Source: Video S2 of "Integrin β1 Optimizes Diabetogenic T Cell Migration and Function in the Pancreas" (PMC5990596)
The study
The authors use intra-vital 2-photon microscopy in a mouse model of autoimmune diabetes to ask how diabetes-causing T cells move through the pancreas, where their target beta cells lie in dispersed islets, and what controls that movement.

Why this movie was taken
It is part of the basic description of T cell motility in the exocrine tissue, with no blocking treatment. The host is an anaesthetised, sub-lethally irradiated InsHA-mCherry mouse, whose beta cells express influenza hemagglutinin (HA) and mCherry. It received HA-specific T cells and was filmed in the surgically exteriorised pancreas 8 days later, before hyperglycaemia. Green (GFP): Clone 4 CD8+ T cells. Blue (CFP): HNT CD4+ T cells. Red (mCherry): beta cells, listed in the caption although the field is exocrine tissue. Single panel, a 200 µm Z-projection, 650 × 650 µm. There are 20 frames over 19 min, about 1 min apart; the number at bottom left runs from 0 to 19, apparently minutes. Movies were stabilised computationally.

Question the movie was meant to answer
How do CD8+ and CD4+ T cells move in the exocrine tissue, in terms of speed, path shape and direction?

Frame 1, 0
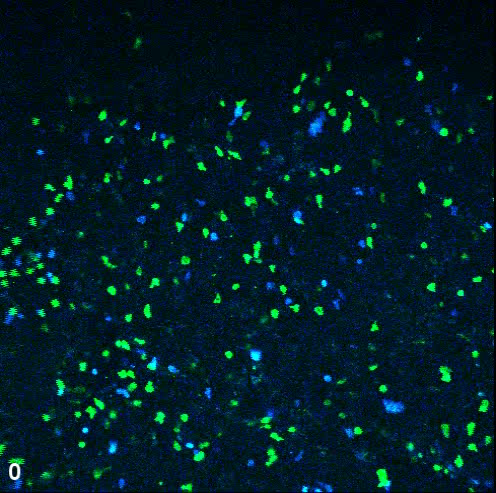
Eight days after transfer, HA-specific T cells have left the blood and spread through the exocrine pancreas, the enzyme-secreting acinar tissue that surrounds the scattered islets. Clone 4 CD8+ cells (GFP) recognise HA peptide on MHC class I, so they can engage beta cells directly. HNT CD4+ cells (CFP) need MHC class II, and so depend largely on antigen-presenting cells. Acinar cells should not make HA, so a T cell here probably has to search, crawling by actomyosin-driven shape change along matrix, vessels and gaps between lobules, guided or not by chemokines. The movie asks how fast, how straight and in what shared direction, if any, each population travels.

The infiltrate is already dense: well over a hundred CD8+ cells outnumber the CD4+ cells, and no mCherry-bearing beta cells are evident, consistent with exocrine tissue. The cells are mostly separate, with looser groupings toward the lower left, and there is no islet-like mass of T cells. Some CD8+ cells are rounded while others are elongated or bent, as crawling lymphocytes often are, although the serrated outlines at the left come from scanning. Apparent CD8+–CD4+ contacts may be cells overlapping in depth, and the few large CFP bodies could be clusters or phagocytes. A single frame cannot show motility.

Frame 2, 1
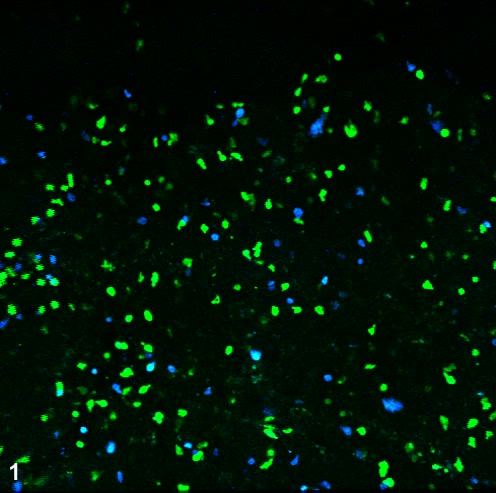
The T cells are already moving as individuals, and unevenly. Over this minute many CD8+ cells stay within about a cell diameter of where they were, while a few appear to crawl roughly 10 µm or more. Because neighbours move different amounts in different directions, this is active migration rather than tissue drift, and no shared heading is apparent yet. One central CD8+ cell that had a thin tail seems to have advanced and become compact, and an elongated one near the large CFP body is now broad and blunt. Both would fit actomyosin cycles of protrusion and rear retraction.

Several close CD8+–CD4+ pairs persist, and one CD8+ cell now lies as a flattened sliver under a CD4+ cell. That could be contact, or overlap in the deep projection. The large CFP bodies barely move, which makes them less likely to be single crawling T cells. A few cells appear without an obvious predecessor, especially CD4+ cells at the upper left, so at one-minute spacing the fastest cells may not be traceable.

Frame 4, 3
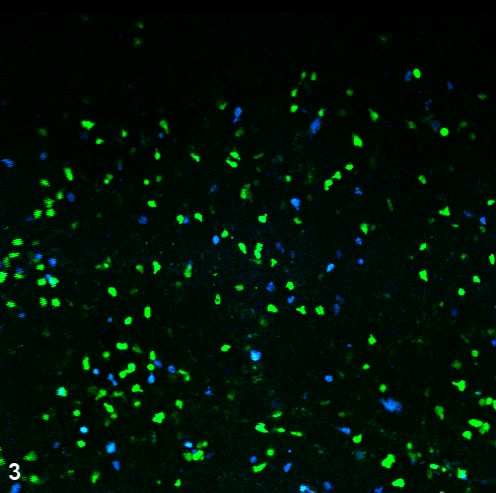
The T cells keep crawling independently, and the movement now persists over consecutive minutes rather than just flickering in shape. In the centre, one CD8+ cell climbs about 15 µm while its immediate neighbour goes roughly 10 µm the opposite way, so there is no gradient steering everyone here. Cells that can be followed cover roughly 5–10 µm per minute in projection, while others, such as the rounded CD8+ cell beside a large CFP body at the upper right, stay put. CD4+ cells show the same range: one travels about 18 µm and another barely moves.

Three CD8+ cells draw into a short file as they head roughly the same way, while near the bottom a small cluster spreads along one line in opposite directions. Both would fit crawling along a shared structure, possibly vessel or matrix, but none is labelled. The central CD4+ cell moves away from its flattened CD8+ partner, so any contact was brief; another nearby pair remains together.

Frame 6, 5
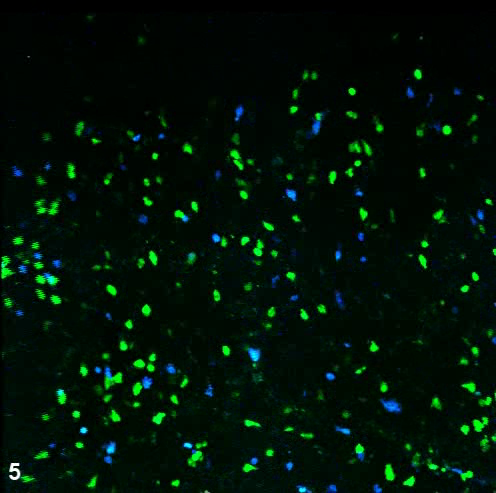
The T cells keep mixing individual crawling with pauses, and the evidence for guidance by local structure is growing. Near the bottom, the slender CD8+ cells strung along one line go on separating, one travelling about 15 µm one way while two go 10–15 µm the other. Such two-way traffic suggests an unlabelled track, perhaps a vessel or matrix fibre, used in either direction rather than an attractant at one end. The three-cell file instead loosens as its leading pair pulls ahead, so that alignment was probably transient.

CD4+ cells can be just as persistent: right of centre, one stretches out and advances about 21 µm in two minutes. Contacts have mixed fates. At the upper right, a CD4+ cell leaves its nearly stationary CD8+ neighbour, covering about 22 µm, while near the bottom another CD8+ cell moves up against a CD4+ cell. One central CD8+ cell slides around a still CD4+ cell without leaving it, although depth overlap could mimic touching.

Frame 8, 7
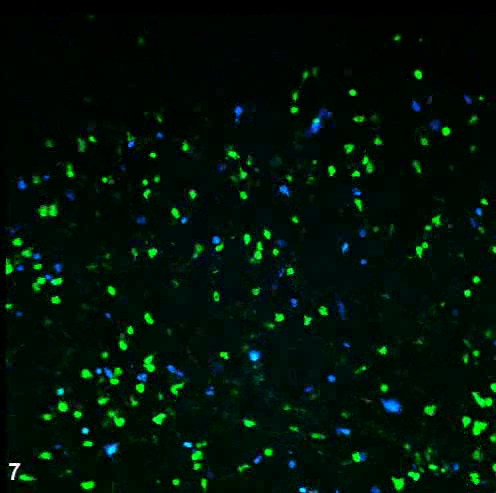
Dwell times between T cells vary widely, and the longest visible contact is with a large CFP body. At the upper centre, a CD8+ cell that was already at the body's tip creeps only about 7 µm and stays over it, while the body gains a side arm. This would fit scanning of an antigen-presenting phagocyte that holds CFP, or of a clump of CD4+ cells, though the two could lie at different depths. Near the bottom, the CD8+ cell that had come up against a CD4+ cell remains beside it, shifting from one side to the other. Elsewhere a central-left CD8+ cell draws away from its CD4+ neighbour, and at lower left another crawls about 12 µm from a small CFP-bright body, which stays put.

Migration stays individual and uneven. Along the proposed track near the bottom, the leading slender CD8+ cell advances another 11 µm or so, while the cell heading the other way stops and shortens, so persistence along the track varies. Two upper-right CD4+ cells travel roughly 15–20 µm in similar directions, yet their rounded CD8+ neighbours barely move. That is too few cells to indicate a common attractant.

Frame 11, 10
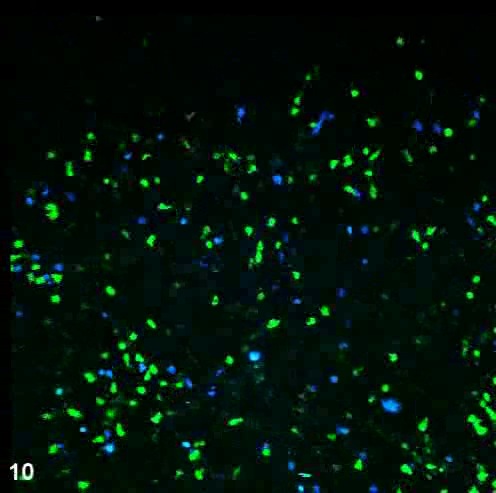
Individual search by the T cells continues, and CD8+–CD4+ encounters can be traced as crawling past a partner. Right of centre, a CD8+ cell moves about 24 µm in three minutes, passing over or under a nearly stationary CD4+ cell and ending on its other side, still adjacent. The CD8+ cell has probably not received a lasting stop signal, though it may pass at another depth. Near the bottom, the earlier pair stays together, so dwell times remain mixed.

Close by, two adjacent CD8+ cells part steadily, one going about 12 µm and the other about 30 µm the opposite way. CD4+ cells diverge too: two near the centre travel about 16–22 µm, while one at the upper right goes about 27 µm roughly the reverse way. This further weakens the case for a field-wide attractant. Speeds reach about 9–10 µm/min in both populations, yet some neighbours barely move, so local contacts or tissue probably set the pace.

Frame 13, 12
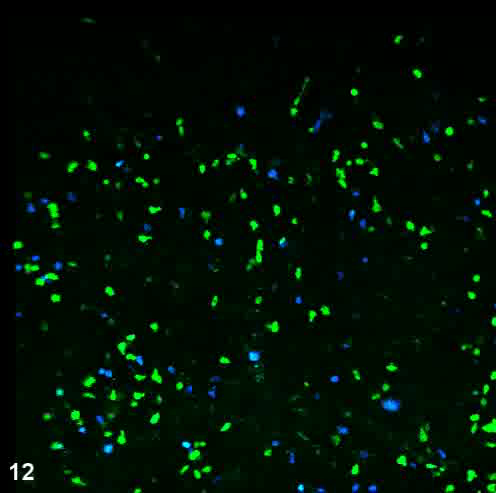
About half of the T cell contacts that can be followed now loosen, so brief encounters and lasting ones coexist. Right of centre, a CD8+ cell leaves an almost still CD4+ cell, moving about 11 µm to end against another CD8+ cell, and near the bottom two touching CD8+–CD4+ pairs draw apart. By contrast, a compact group of CD8+ cells around a CFP-bright body, toward the lower left edge of that region, keeps the arrangement it has had since the start. In the centre, a CD4+ cell probably approaches a nearly stationary CD8+ cell until they overlap, so either population can do the approaching.

Two neighbouring CD4+ cells head the same way, but one covers about 21 µm and the other 9 µm, so pace differs even where direction is shared. At the upper centre, a thin GFP-bearing strand about 25–30 µm long now joins two CD8+ cells of a short line. Both bodies were already separate at clock 10, so this is probably a process or rear tether of one cell rather than a single stretched cell. Two CD8+ cells appear at the upper left without visible predecessors, perhaps from another depth; extravasation cannot be distinguished.

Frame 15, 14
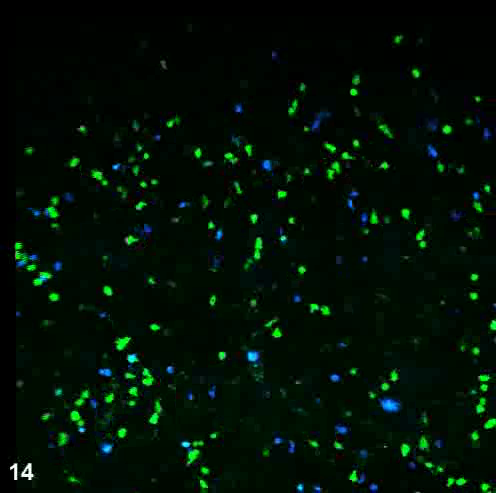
The T cells now form new encounters while most contacts that can be followed hold, so the loosening seen earlier was probably one phase of continual turnover. Above and right of centre, two CD8+ cells crawl toward each other, about 10–12 µm each, and meet end to end. Lower down, a CD8+ cell advances about 15 µm to lie beside a CD4+ cell, and at lower left a CD4+ cell slides onto a CD8+ neighbour until their signals overlap. The central CD4+–CD8+ pair also stays overlapped. Head-on approaches fit chance meetings or two-way use of shared paths, and need no common attractant; depth overlap remains possible.

Pace is still uneven: a CD4+ cell moves about 20 µm away from a rounded CD8+ cell that hardly shifts. At the upper centre, the CD8+ cell at the far end of the strand advances about 12 µm along the line where the strand lay, and the strand disappears, which would fit a cell following its own process or a neighbour's route. The CD8+ cell on the large CFP body has reached that body's other end.

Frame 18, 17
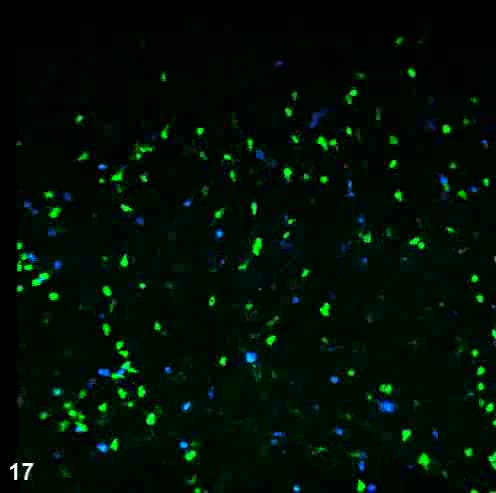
At the lower left, CD8+ cells both disperse and gather within one patch of tissue. A large CFP-negative CD8+ body first resolves into separate cells, at least three of them, so it was probably a tight group rather than one dividing cell. One moves steadily away, about 25–28 µm in three minutes, while the other two stay nearby. With CD8+ cells already further up, they now form a loose file, which would fit a shared, unlabelled path.

Just below, a CD4+ cell crawls about 20 µm, mostly between clock 15 and 16, and two CD8+ cells shift the same way and end flanking it. This could be a brief multicellular encounter, a local cue, or depth overlap. A nearby CD8+ cell travels about 18 µm to settle against a CFP-bright body.

Other CD8+ cells, including a ring-like one near the centre, hardly move. Shared direction therefore seems local, still without a field-wide heading.

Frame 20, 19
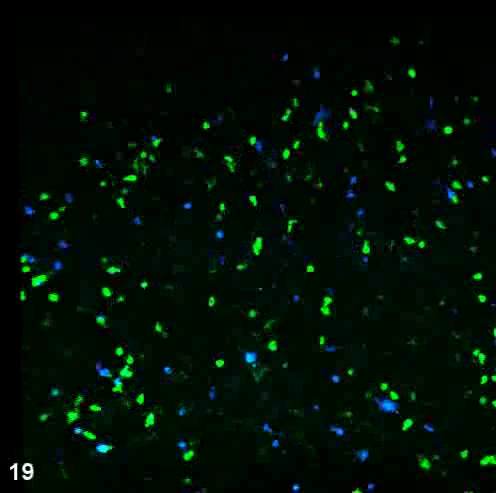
The movie ends with the T cells still searching individually, although some share routes. At the right, a CD4+ cell and the CD8+ cell beside it travel together about 20 µm in two minutes, while a second CD8+ cell comes about 14 µm the opposite way to meet them. The CD4+ cell had trailed this CD8+ cell by about 40 µm at clock 8 and caught up by passing over almost the same positions a few minutes later. A shared, unlabelled path is therefore likelier than a lasting bond, though pursuit is possible.

Near the right edge, three CD8+ cells in file advance about 10–17 µm behind an almost still front cell, which again suggests a local track. Elsewhere a CD8+ cell slides about 15 µm onto a CD4+ cell until their signals overlap, and another reaches a large CFP body. The ring-like CD8+ cell still hardly moves.

Over 19 minutes, tracked cells average roughly 4 µm/min in projection in both populations, with bursts near 10 µm/min. Paths range from near-immobility to the trailing CD4+ cell's almost straight run of about 170 µm, and no strong common direction appears.

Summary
Eight days after transfer, HA-specific T cells have infiltrated the exocrine pancreas, where no mCherry-bearing beta cells are evident and antigen is probably scarce. Clone 4 CD8+ cells (GFP) outnumber HNT CD4+ cells (CFP) from clock 0. Both crawl as individuals, presumably by actomyosin-driven shape change. By clock 3, neighbours were moving 10–15 µm in opposite directions, which argues against tissue drift or one shared attractant. Mobile cells of both types reached about 9–10 µm/min while others hardly moved. Some runs were long and nearly straight: one CD4+ cell covered about 170 µm from clock 1 to 19, another about 130 µm roughly the opposite way, and a CD8+ cell about 105 µm from clock 7 to 19. From clock 3 to 7, slender CD8+ cells near the bottom separated both ways along one line, as if on an unlabelled track.

Apparent CD8+–CD4+ contacts turned over: about half of those followed loosened between clock 10 and 12, and new ones formed by clock 14. A few lasted. One CD8+ cell crept along a large CFP body from about clock 1 to 15, and a compact group near the bottom persisted throughout. The infiltrate stayed dispersed, which would fit a search whose routes are set locally.

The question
The movie answers partly. On speed, tracked cells average roughly 4 µm/min in both populations, without a clear difference. These are lower bounds, because depth is projected and one-minute intervals lose the fastest cells. In the same mouse model, CD8+ cells were faster than CD4+ cells in exocrine tissue when an islet was in the field (7 against 5 µm/min), but the two had similar velocities more than 600 µm from an islet [PMC5778106]. On path shape, both populations include near-stationary cells and cells that hold a course for over 100 µm. On direction, neighbours moving within about 25 µm of each other tend to share a heading, and this fades by 100–200 µm. Any field-wide bias is weak and about the size of the leftover tissue drift. The movie does not show what controls the movement.

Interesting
1. Some CD8+ cells barely move throughout, including the ring-like cell near the centre and a rounded one at the upper right, and several CD4+ cells stay put while others run. They could be held by local antigen presentation, confined, dying, or, for GFP, be phagocytes. CD4+ arrest in exocrine tissue depended on MHC class II in this model [PMC5778106], but nothing here reports the cause. Calcium and death reporters, phagocyte labelling and MHC blockade would separate these.

2. A CD8+ cell spent roughly 14 minutes creeping about 40 µm along a large CFP body, near 3 µm/min, and CD8+ cells lie against two such bodies at clock 19. They might be CD4+ clusters or phagocytes that took up CFP, perhaps presenting antigen. T cells often lie against F4/80+ and CD11c+ cells in this tissue [PMC5778106]. My confidence is low, because overlap in depth or chance could explain it. Phagocyte reporters, 3D contact times and randomised positions would test this.

3. One CD4+ cell retraced a CD8+ cell's route for about 70 µm, and CD8+ cells form files with two-way traffic on one line, suggesting shared tracks such as matrix or vessels. The study's second-harmonic movies show T cells beside matrix fibres along vessels and among parallel fibres in exocrine tissue. My confidence is moderate for shared routes and low for their cause here. Second-harmonic imaging, a vessel dye and 3D tracking of the same field would show whether paths follow either.

